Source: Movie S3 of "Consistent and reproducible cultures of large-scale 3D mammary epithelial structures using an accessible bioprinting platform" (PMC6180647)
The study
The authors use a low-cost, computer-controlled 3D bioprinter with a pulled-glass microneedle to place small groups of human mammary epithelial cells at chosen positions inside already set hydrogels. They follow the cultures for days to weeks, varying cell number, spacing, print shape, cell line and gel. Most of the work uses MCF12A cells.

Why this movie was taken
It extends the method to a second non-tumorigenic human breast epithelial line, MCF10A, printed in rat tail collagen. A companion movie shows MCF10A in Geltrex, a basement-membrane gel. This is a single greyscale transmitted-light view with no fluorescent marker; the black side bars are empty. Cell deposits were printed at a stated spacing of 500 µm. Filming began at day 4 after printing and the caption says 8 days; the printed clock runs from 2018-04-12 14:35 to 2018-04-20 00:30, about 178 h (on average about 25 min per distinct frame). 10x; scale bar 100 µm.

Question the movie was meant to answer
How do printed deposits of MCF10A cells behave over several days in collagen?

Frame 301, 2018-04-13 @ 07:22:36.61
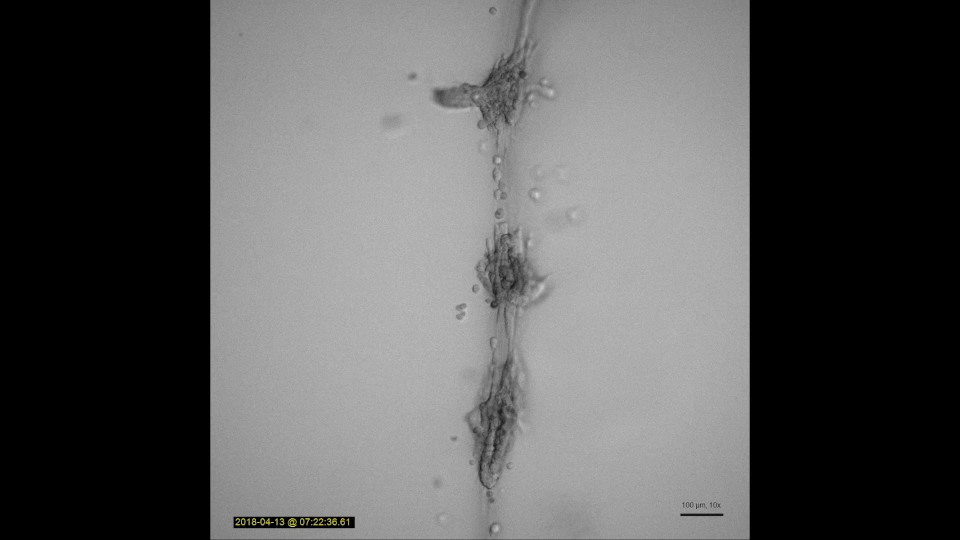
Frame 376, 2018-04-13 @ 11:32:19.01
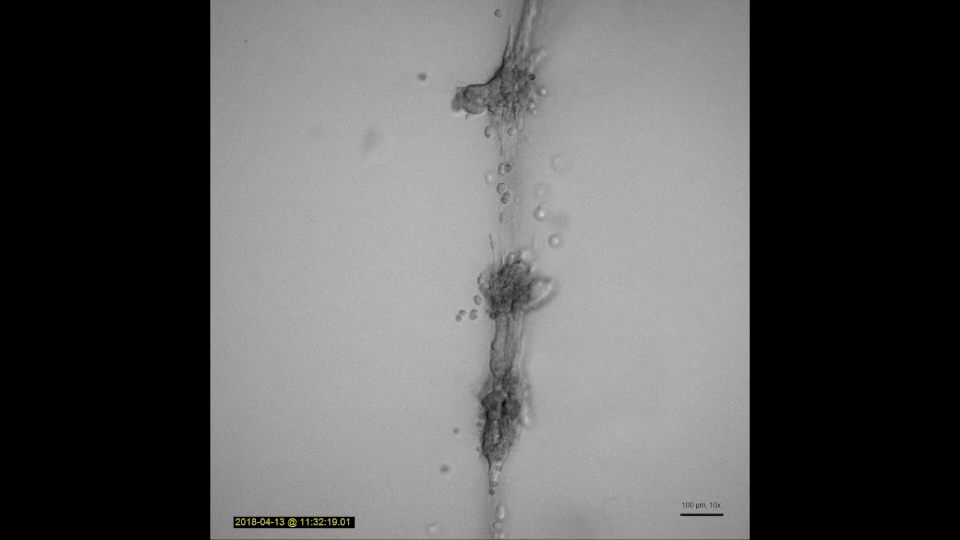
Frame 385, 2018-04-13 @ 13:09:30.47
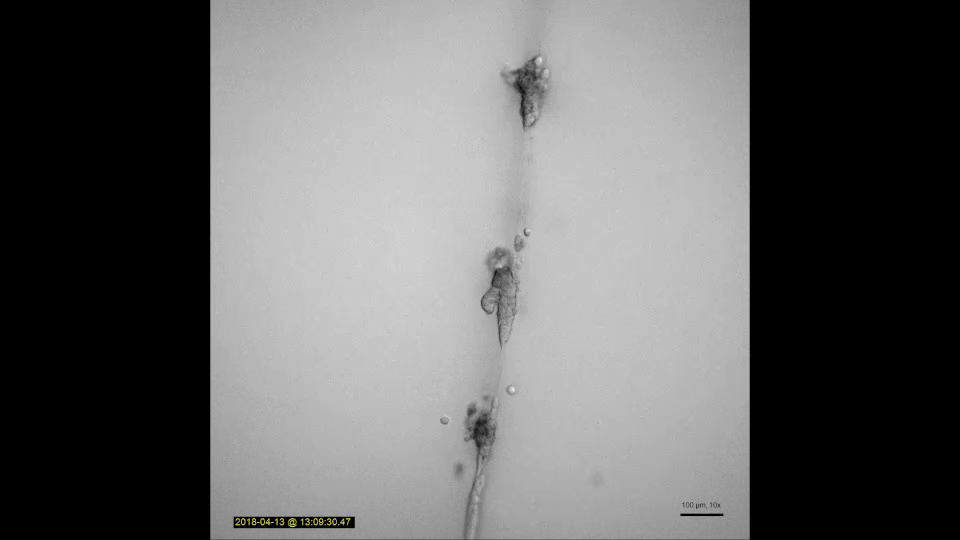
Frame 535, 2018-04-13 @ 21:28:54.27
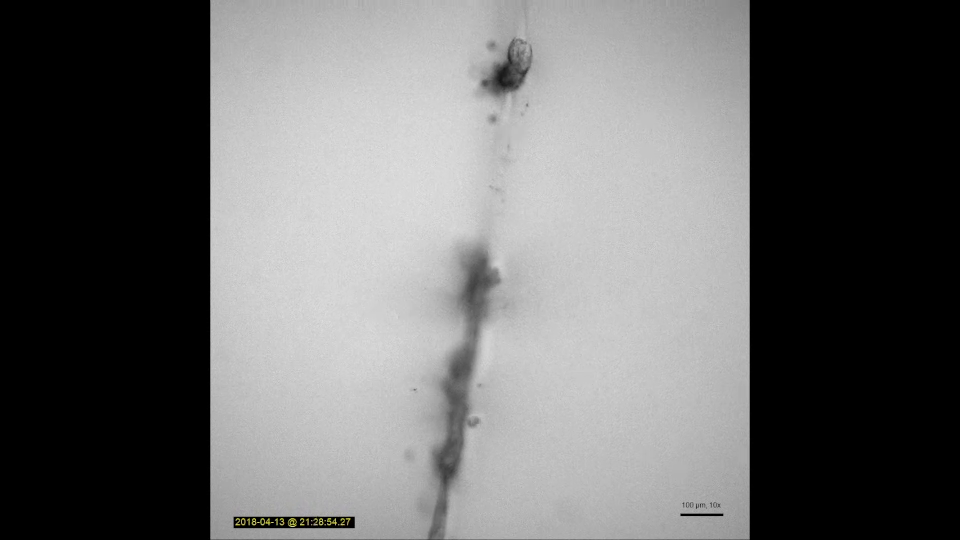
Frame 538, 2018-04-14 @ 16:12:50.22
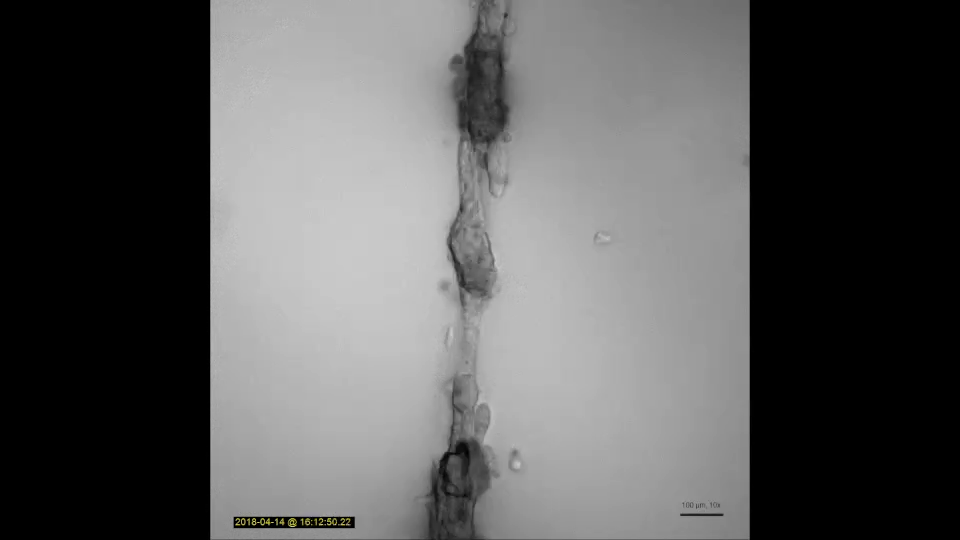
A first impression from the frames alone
A deposit follows its converging neighbours at matched speed across a cell-poor gap, as if towed. The upper of the three original deposits moves about 430 µm toward the others in 8.3 h (roughly 50 µm/h), while the lowest moves far less. A fourth deposit behind it keeps an almost fixed spacing of about 450 µm although no cell bridge is visible, only a faint straight band. Stray cells beside the lowest deposit shift much less, so field drift does not explain it. In other work, contracting epithelial clusters strain collagen into tension lines over hundreds of micrometres. Whole-deposit towing through such a line would make matrix, not only cell migration, the agent that assembles the cord. That cause is inferred; matched independent migration is possible.

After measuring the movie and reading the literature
Converging cell clusters carry their surroundings with them
In one filmed row of printed breast epithelial cell clusters in collagen, four of four specks in a cell-poor gap moved at nearly the same speed as the clusters at its two ends, which suggests the clusters were carried along with the material around the line and did not mainly crawl through it.

The cause cannot be tested here: the movie has no beads, fibre image, cut or inhibitor, and my attempts to track unlabelled gel away from the line failed. What follows rests on one trailing deposit, one gap and one clip.

The first reader saw a deposit follow its converging neighbours across a gap with no visible cell bridge and suggested towing. The motion is real. The clip follows a cut, so its deposits should not be equated with those before frame 376. Over 8.3 h the upper deposit moved 448 µm, the middle one 211 µm and the lowest 87 µm (a check with). The trailing deposit, trackable for 3.8 h, moved at 44 µm/h against 46 for the one ahead; spacing went from 477 to 488 µm.

The new fact is that the gap holds small specks that serve as accidental markers. The reader said still markers would refute the idea. Four of four moved: 332-340 µm in 6.3 h against 327 for the upper deposit, three with closely matched speed changes (r = 0.88-0.91) and one less so (0.58). Six of six reliably tracked objects beside the line also moved within about 25% of the deposit at their level. Field drift cannot give 8 to 54 µm/h in one frame.

The best reading is that the deposits are carried by deforming material. Shortening is concentrated in the two lower gaps (45% and 42%), while the upper gap moves nearly undeformed. That favours matrix movement as one agent of assembly. It does not establish towing: the gap shows no clear stretch, no lag can be resolved, and a weakly anchored gel block would look the same. A thread sliding through still gel remains open.

Some measurements point the other way. The trailing deposit's speed changes match the upper deposit's only weakly (r = 0.45). A cell beside the trailing deposit outran it, and one beside the lowest deposit drifted 20 µm from it. The effect repeats in 0 of 3 other movies: positions were stable in Geltrex and, tellingly, in MCF12A in collagen; the third was judged by eye. Earlier stretches of this movie converge slowly or not at all.

The paper neither measures nor describes this motion; it credits travelling cells and extending processes, and Fig. 6 shows only end states. The nearest paper opened, PMC8115695, shows mammary organoids pulling collagen at long range. What remains new is carriage of a neighbouring deposit with its gap intact, seen once.

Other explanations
1. Independent matched migration of D4 and D1 through still matrix: about 8%. The reader's refuting test was still markers in the gap; 4 of 4 specks moved, with 6-14 µm slip in about 330 µm. It survives only if all four are debris stuck to an unseen thread or cells.

2. A narrow thread, secreted strand or needle-track plug sliding inside stationary gel: about 20%. The straight band and the specks lying on it fit. Against it, the speck right of D4, the blob about 100 µm off the line and the cells beside D3 move too. Gel farther out at D1/D4 height is untested, so this stays open.

3. Bulk sliding of a weakly anchored upper gel block without line tension: about 40%, a form of the leading explanation, not separable from towing here. The +2% gap change gives no clear sign of stretch.

4. Stage or field drift as the cause: under 3%. Objects in the same frames move at 8 to 54 µm/h.

5. Tilt or focus change: under 5%. It cannot shorten D1-D3 by 350 µm and leave D4-D1 fixed.

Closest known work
NEAREST, opened at passages: PMC8115695. Human mammary organoids in collagen pull beads toward branches over hundreds of µm, with ROCK inhibition, cytochalasin and UV-cut tests. Same: epithelial tension displaces collagen at long range. Differs: displacement falls with distance, and the passages read do not describe a neighbouring cluster being carried. What is left as new: one deposit, with its roughly 480 µm gap intact, moving as a block behind converging neighbours.

PMC3382645 (opened): smooth muscle cells displace collagen at up to at least 300 µm in 8-12 h. Same scale; different cells and geometry.

PMC7192581 (opened): tumour spheroids contract collagen, tracked by beads in brightfield; warns that other spheroids outside the field may affect the deformation. Spheroids were kept apart.

PMC3972096 (opened): human breast cells reorganise collagen; no convoy of deposits in the passages read.

PMC6522494 (same group, opened by word search): only a methods hit.

PMC6478854 (abstract only): fibroblast deformation fields attract macrophages, by active migration.

Searches for two remembered papers on collagen lines between epithelial clusters did not return them, so a closer precedent may exist.

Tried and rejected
Gel texture tracking by shift-and-add: first version failed its gap-speck control (z 1.8) although its far-cell control worked (z 8.3); second version not discriminating. Neither is evidence either way.

Fourth gap speck ('speck200') before frame 421: poor match (minimum 0.48) and apparent speed 23 µm/h against 62 for D1; treated as a tracking failure, so only later frames are used.

Speck left of D2: track jumps between features (50 to 78 µm from D2), excluded from the count of six.

Tracks 'speck159b' and 'speck212' in the D1-D2 gap merge with D1's leading tip and are not used as matrix markers.

Lag: zero lag is best for four of four specks versus D1, but with 10-min sampling and 40-min windows it cannot show which end leads; the D4-D1 lag series is too short.

Movie S1 tracking: minimum match 0.07, rejected.

